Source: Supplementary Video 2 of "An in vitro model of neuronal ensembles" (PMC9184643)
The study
The authors grow dissociated hippocampal cells from E17-18 mouse embryos on a non-adhesive PDMS mold, where they self-organize into a Modular Neuronal Network (MoNNet): many spheroids of cells joined by interconnections. They film neuronal activity over weeks of culture and later use the system to model schizophrenia-related mutations.

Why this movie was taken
It shows representative untreated MoNNets at three stages of culture, side by side: Phase I (left, about 10-17 days in vitro), Phase II (middle, about 18-26) and Phase III (right, about 27-30). The exact age of each sample is not given; each sample was imaged only once, so the panels are different cultures. They are presumably wild-type (CD-1) mouse. Neurons express the calcium sensor GCaMP6f from the synapsin promoter (greyscale, brighter when calcium rises). Wide-field fluorescence at 37 °C, recorded at 30 Hz; only a subset of the data is shown. The printed clock runs from 0.00 to 188.65 s. Scale bar 500 µm.

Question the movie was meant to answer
How is calcium activity distributed in time and space, within and between spheroids, at each of the three stages?

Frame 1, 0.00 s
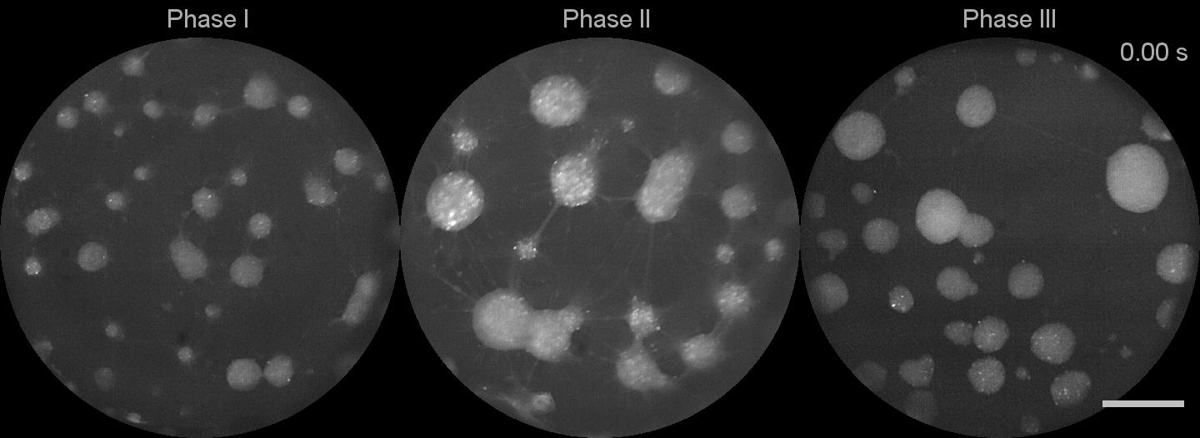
Hippocampal neurons, seeded on PDMS they cannot grip, have stuck to one another and built spheroids linked by cables that are probably bundled axons. When a neuron fires, calcium enters through voltage-gated channels, binds GCaMP6f and brightens the cell for a fraction of a second to seconds. Each flash therefore reports spikes or bursts, blurred in time. In other hippocampal cultures, recurrent glutamatergic synapses recruit neighbours into shared bursts, while inhibition and synaptic depression end them. Here, dense contacts within a spheroid should favour local synchrony, and the cables could carry it onward. The movie tests how far activity spreads at each stage.

At this instant the Phase II culture shows the most obvious wiring: a thick, straight cable joins a small spheroid to a larger one, finer strands fan out between others, and two large spheroids have merged. Bright, soma-sized spots stud several of its spheroids, while the merged pair is more uniform. Phase I spheroids are mostly small, with faint links. Phase III includes large, smooth spheroids and few visible cables, though thin neurites may go undetected. A single frame cannot separate firing from resting fluorescence, because GCaMP level and spheroid thickness also set brightness. These are also separate cultures, so size differences need not reflect age.

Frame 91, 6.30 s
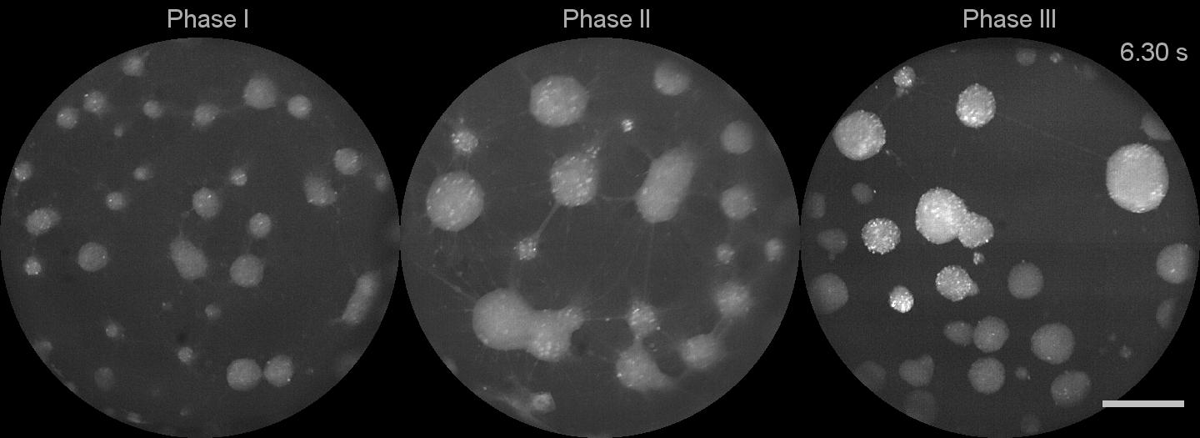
The Phase III culture fires a network burst. Between 4.20 and 5.25 s, about nine spheroids jump from dim to bright, including the fused pair and the large spheroid more than a millimetre away. By 6.30 s they are fading unevenly, leaving individual somata bright. The rise is too brief to order the spheroids here, but it suits axonal spikes relayed by excitatory synapses. Slower decay probably reflects calcium clearance and lingering firing, with synaptic depression or inhibition ending the burst.

Wiring seems to matter more than distance: a faint strand joins two recruited spheroids, while silent spheroids sit beside active ones. This argues against a diffusing signal, although the silent ones could be connected yet below threshold.

In Phase I, one small peripheral spheroid flashes alone near 3.15 s, so that activity stays local. Several Phase II spheroids lose their bright spots gradually, so part of their initial brightness was probably calcium from earlier firing; one tiny spheroid brightens by 6.30 s.

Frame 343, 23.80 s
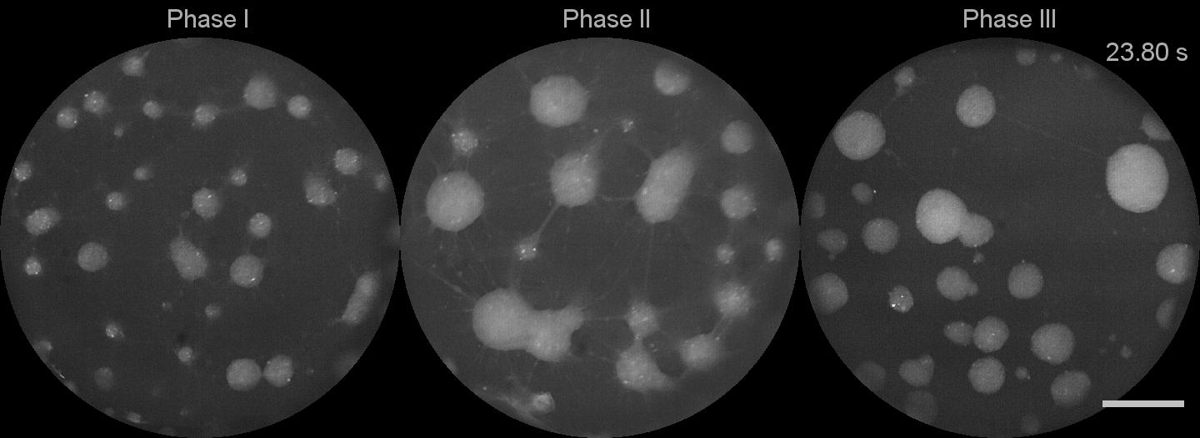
The Phase III network falls silent after its burst. The recruited spheroids lose most of their extra GCaMP signal by 9.10 s and reach a nearly steady level by about 12 s, with no second shared burst through 23.80 s. Calcium pumps and exchangers, plus release of calcium from the sensor, probably set this decay. The longer pause could reflect recovery of depleted synapses and slow potassium currents, or simply the wait for enough neurons to fire together again. The big spheroids stay bright but smooth, so that brightness is mostly resting sensor in a thick ball of cells. One small spheroid keeps a few bright somata throughout, suggesting cells with persistently high calcium, perhaps stressed ones, or high GCaMP. A small spheroid at the upper edge flashes alone near 14.7 s, so single spheroids can fire while the network rests.

Phase II also quiets: its speckled somata fade into smooth spheroids by about 10 s, strengthening the view that it began in the tail of an earlier burst. In Phase I, two small left-edge spheroids each flash repeatedly, one near 11 and 18 s, the other near 11.6 and 20.3 s, while most others stay quiet. Each returns after 7 to 9 s, but their order and spacing vary, so they look like two local rhythms rather than one coupled pair.

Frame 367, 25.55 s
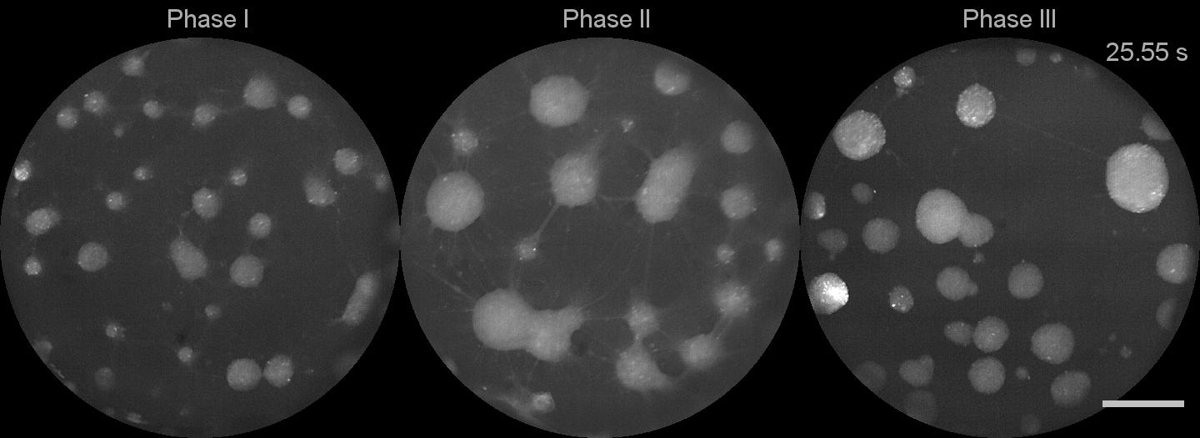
The Phase III network fires a second shared burst about 19 s after the first, but with a smaller cast. Between 23.80 and 24.15 s, the four spheroids along its upper arc light up, including the pair joined by a faint strand. Two spheroids at the left edge begin more weakly and brighten further by 24.50 s. Axonal conduction over a millimetre or two should take only milliseconds, so this lag probably reflects excitation building up within each late spheroid, although slower calcium build-up could mimic it.

The fused pair, recruited last time, now stays at rest, so membership varies between bursts. Its neurons may have been below threshold or still depressed, or the burst may have started elsewhere. The early spheroids fade from about 24.85 s, leaving scattered bright somata, while the larger edge spheroid stays bright, suggesting prolonged firing or slower calcium clearance.

In Phase I, one small edge spheroid flashes alone, peaking near 25.20 s; Phase II stays quiet.

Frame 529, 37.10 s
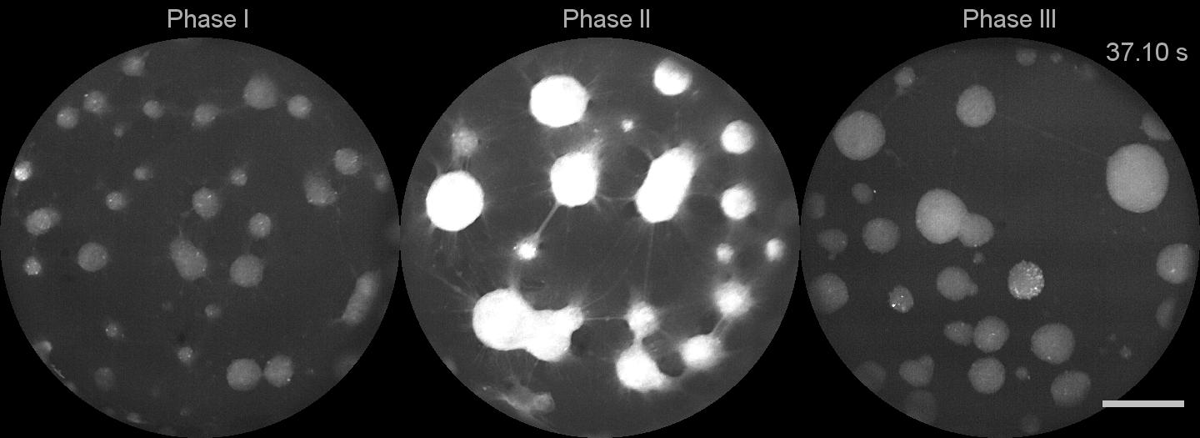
The Phase II network fires its first shared burst of the movie, recruiting nearly every spheroid. It builds up first: scattered cells brighten across several spheroids from about 31 s, most strongly near 33.25 s, then partly fade by 35.00 s. All are near rest at 36.75 s, and 0.35 s later nearly all are bright: the large spheroids are already saturated, while several small ones are still rising. Probably the sparse firing raised excitability until recurrent synapses tipped the network over threshold, though it could be coincidental. The thick cable also brightens, by far more than the background beside it, which favours calcium entering active axons over scattered light alone. Two peripheral spheroids stay comparatively dim, so coupling is broad but not complete. The prelude differs from the speckle at the start: it lifts whole-spheroid signal by about 5% rather than up to 30%, and in the large left and central spheroids it marks different cells.

In Phase III, the late edge spheroid returns to rest by about 29.40 s; from about 35.4 s one central spheroid lights up alone, so activity there can also stay local. In Phase I, the left-edge spheroids keep flashing separately, but two small lower spheroids flash together near 26.6 s, a first hint of coupling there.

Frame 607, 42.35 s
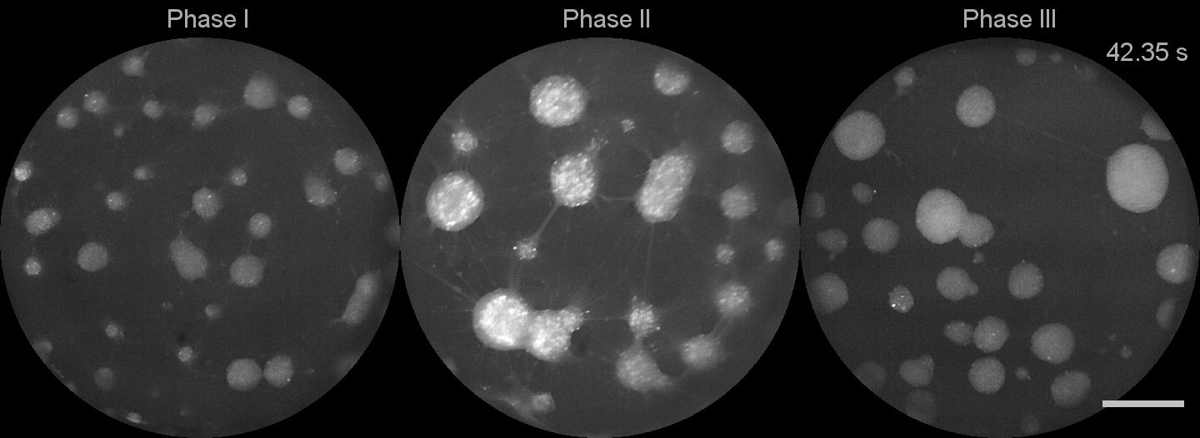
The Phase II burst is ending, and its spheroids recover at different speeds. Several smaller spheroids reach full brightness only after 37.10 s, so the burst was still growing at that moment. Their glow also changes from diffuse to sharply marked somata. Thin neurites, with little volume to fill, probably gain and lose calcium sooner than cell bodies do, though scattered light and saturation could add to the early haze.

Small spheroids break into speckles from about 38.85 s, while the largest stay saturated until about 40 s. Larger populations may sustain firing longer, but saturation and thickness could mimic this. At 42.35 s many somata remain raised, consistent with slow calcium clearance and some residual firing.

In Phase I, the same two small lower spheroids, roughly 450 µm apart, flash together again near 39.6 s, as they did near 26.6 s, and a third small one beside them rises weakly. This repeat makes coupling likelier than coincidence. An edge spheroid flashes about a second earlier, but it keeps its own rhythm, so it need not be the trigger. Phase III's lone active spheroid quiets by about 38.5 s without recruiting others.

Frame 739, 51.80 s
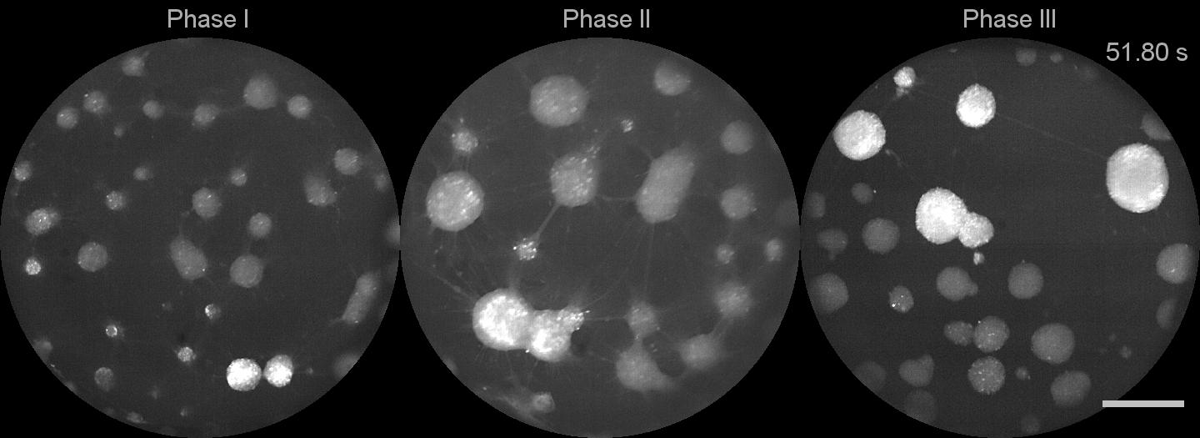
The Phase III network splits its activity between groups of spheroids. At 47.6 s a compact lower group of three spheroids and a tiny companion bursts within 0.35 s, then fades to scattered bright somata by 50.05 s. At 51.45 s the four upper-arc spheroids fire again, now with the fused pair, while the lower group keeps decaying and the left-edge spheroids recruited last time stay quiet. Strong wiring within each group and weaker links between them would explain this. A tiny spheroid beside the fused pair brightens in both bursts, so it may be linked to both groups, but the roughly 4 s gap is far longer than axonal conduction. Slow build-up of excitation, or coincidence, could fill it.

In Phase I, the small lower spheroids flash together at about 44.5, 47.3 and 50.8 s. The touching pair near them rises weakly at 47.3 s and lights up fully from 50.4 s, so repeated input may have tipped it over threshold. The left-edge spheroids keep flashing on their own.

Most Phase II spheroids relax, with one weak shared rebound at 45.15 s. The merged pair stays bright because it keeps firing: its signal rises and falls about once a second, both lobes in step, which slow calcium clearance alone cannot produce. Elsewhere, the tail of the burst marks largely the same somata that were bright at 0 s.

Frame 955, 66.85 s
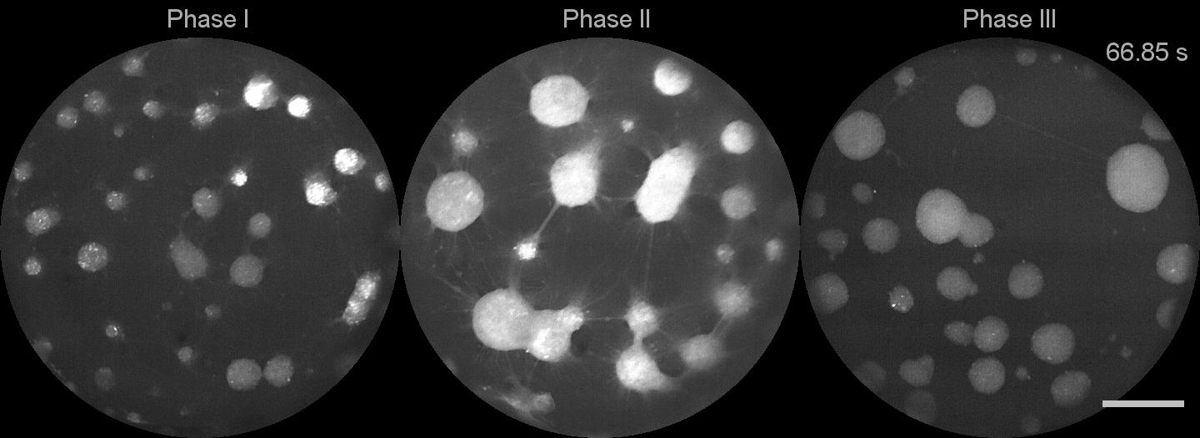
The Phase II network begins a second shared burst about 30 s after the first, without a sparse-firing prelude: most spheroids are at rest at 66.50 s, then many glow by 66.85 s. The long prelude is therefore not essential. The central, elongated and upper spheroids are already bright, while the merged pair and the large left spheroid rise less. The pair had kept pulsing until about 64 s, so it had barely 3 s of quiet before this burst, which makes synaptic depression a good candidate for its weak response. Its speckle dissolves into diffuse glow, again suggesting that neurites fill with calcium first.

Phase I shows its widest coordination yet, and it comes in abrupt steps. Four right-hand spheroids light up together at 59.15 s, and the upper right ones, with weaker rises along the upper left, jump together at 64.40 s. Within each step spheroids a millimetre apart rise within 0.35 s, fast enough for axonal relay, yet about 5 s separates the steps. Excitation probably has to build up before each new group tips over threshold, though independent ignition could mimic it. The touching lower pair stops firing by about 63 s.

Phase III's upper group rests by 54.25 s; a few small edge spheroids then flash around 59–62 s without recruiting it.

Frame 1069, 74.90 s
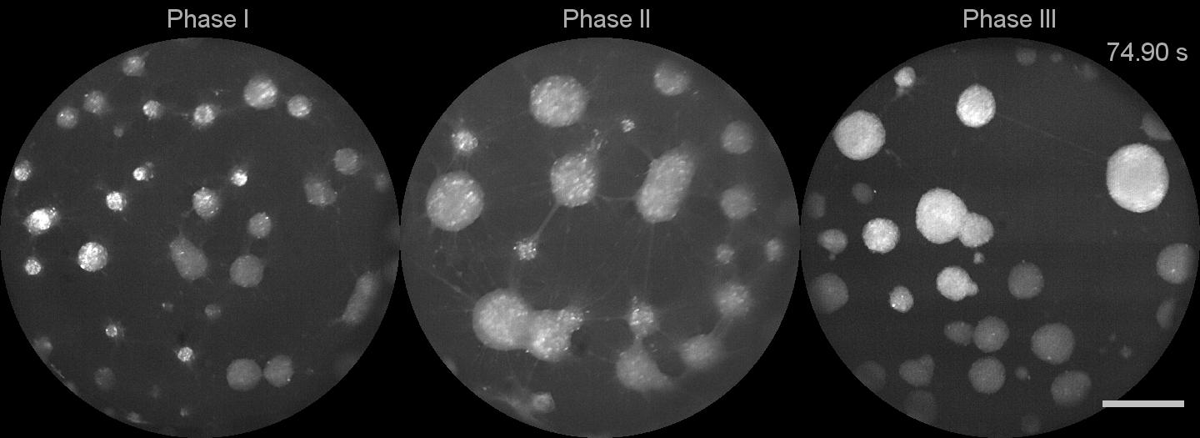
The Phase II burst comes in two waves, then ends. Central and upper spheroids saturate by 68.25 s while a right-edge chain rises only weakly; at 69.30 s the whole network discharges again, and this time the chain fires fully and together. The chain seems tightly wired internally but able to ignore a first volley, so it probably needed summed input. The large left spheroid and the larger part of the merged pair also jump at 69.30 s but never saturate throughout, favouring partial recruitment, perhaps through depression, over simple lateness. Speckle returns from about 70.70 s as cells clear calcium at different rates.

Phase I coordination now crosses the culture in further steps. Left-hand spheroids and the upper row jump together at 68.2 s and pulse again near 70, 72 and 74 s, while the right-hand ones fade. Groups ignite as units within 0.35 s and pause for seconds in between, so this is a relay between groups rather than a steady wave. Quiet central spheroids argue against a diffusing front, though independent firing remains possible.

In Phase III, the central spheroid that fired alone near 36 s flashes alone again near 70 s. By 74.90 s about ten others burst within 0.35 s, including the fused pair and the strand-linked upper and large right spheroids. The lower group and the early spheroid stay at rest, so its causal role is doubtful.

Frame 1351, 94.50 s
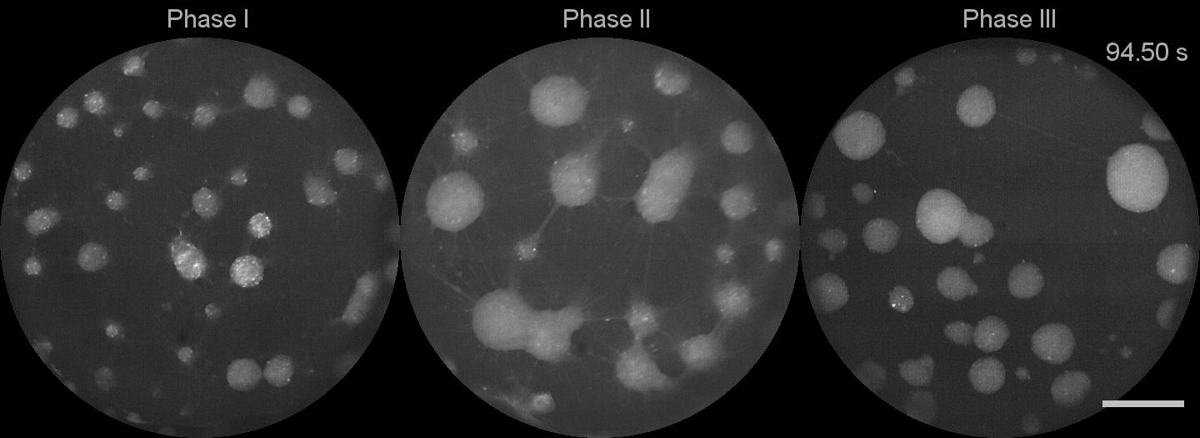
The Phase I culture passes activity between local groups, while the other two networks recover. One central spheroid brightens from about 75 s, and a cluster at the upper left jumps together at 80.15 s. At 84.70 s three larger neighbours of the central spheroid light up within 0.35 s, and the central one, which had partly faded, fires again with them. This central group stays bright together to about 90 s and is fading by 94.50 s. Faint strands link several of its members, so recurrent excitation within the group probably sustains the long plateau, although slow calcium clearance would also prolong it. The elongated spheroid glows diffusely before its somata stand out, as in Phase II bursts.

The central spheroids were late rather than unresponsive, which weakens my use of their silence against a spreading front. They fire after spheroids on both sides, though, and all at once, so no simple front fits. Two tiny lower spheroids flash near 82.3 s and again near 85.8 s, so any refractory pause there is as short as 3.5 s.

Phase III's burst has collapsed into scattered somata by 78.05 s and rests by 81.20 s; Phase II has lost most of its speckle by then. Neither shows another shared burst.

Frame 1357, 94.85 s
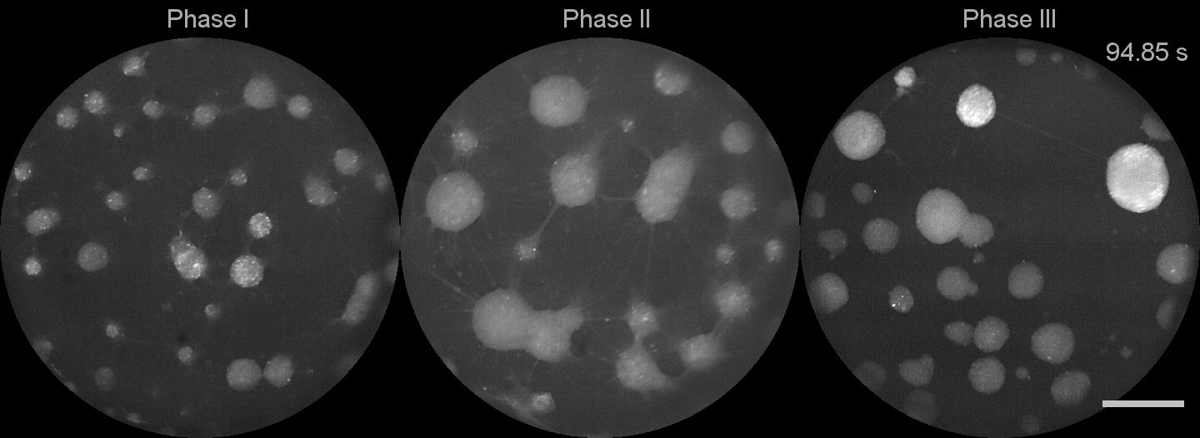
The Phase III network's upper group fires again, about 20 s after its last burst, and within 0.35 s. The strand-linked pair jumps from smooth resting GCaMP signal to brightly textured tissue, a small spheroid at the upper edge joins, and its large left neighbour rises less, so it is either partly recruited or slightly later. The fused pair and lower group stay at rest, much as at 25.55 s, so this looks like a recurring module whose wider partners join only sometimes, perhaps depending on their recovery or excitability.

The strand itself brightens along its length, including far from either spheroid. That favours calcium entering active axons over scattered light, and supports the strand as a working link, although the sampling cannot show which end fired first. The big spheroid brightens most in patches near its rim. Its outer neurons may be more active, but blur and overlapping signal through its thick centre could hide cells there.

Phase I's central group keeps its residual glow; Phase II stays at rest.

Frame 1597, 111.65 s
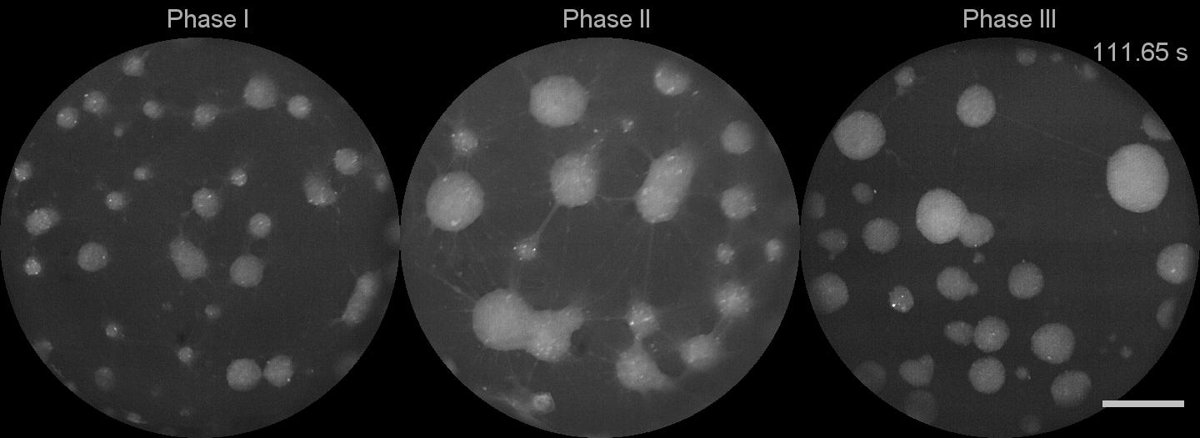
The Phase III upper group's burst is brief. Its large left neighbour starts to fade by 95.20 s after reaching only about a third of its usual rise, so it was partly recruited rather than late. By 97.65 s the strand-linked pair has lost most of its extra calcium signal, and the large spheroid's bright rim patches have smoothed out, so those patches reported firing rather than uneven sensor. The strand also drops back to its faint resting GCaMP level. Single spheroids then fire: a small left one near 102 s, and from about 104.3 s the central spheroid that had fired alone near 35 and 70 s, with many somata marked out before it nears rest at 108.85 s. Intervals of 34 and 35 s, unaffected by the network bursts in between, suggest that this spheroid paces itself and is poorly coupled to its neighbours.

Phase II moves from rest to sparse firing: scattered somata brighten by 106–109 s, most clearly in the central, elongated and lower spheroids, then partly fade. This resembles the prelude to its first burst, but no shared burst has followed by 111.65 s, so sparse firing is not immediately sufficient.

Phase I's central group reaches rest by 97.65 s. The two coupled lower spheroids flash together near 101.2 s and left-edge spheroids flash separately, so wide coordination there is intermittent.

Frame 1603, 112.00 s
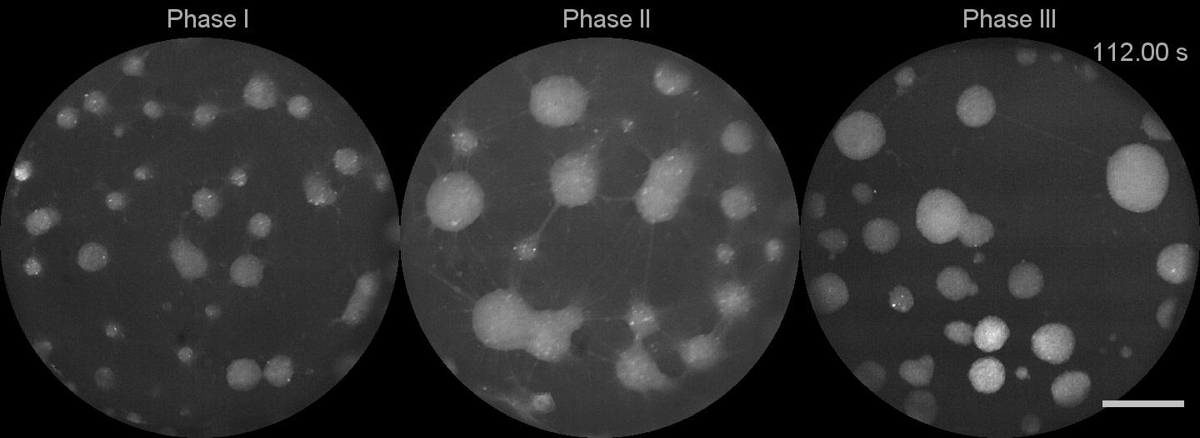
The Phase III network's lower group fires together, about 64 s after its burst near 47.6 s. Within 0.35 s, the same three spheroids and their tiny companion jump from resting GCaMP signal to bright, finely textured tissue, while the upper group and fused pair stay at rest. This repeat with no upper-group burst alongside it supports a second module that can ignite by itself, and makes the earlier 4 s sequence between the groups look less like an obligatory relay.

Two flanking spheroids, one touching the brightest member, rise more modestly. They may be partly recruited or slightly later, though light scattered from bright neighbours could add a little. No cables show between these spheroids, so fine axons below detection probably link them. The rise is too fast to show which member fired first.

In Phase I, one small left-edge spheroid flashes alone. Phase II keeps its sparse active somata but still does not tip into a burst.

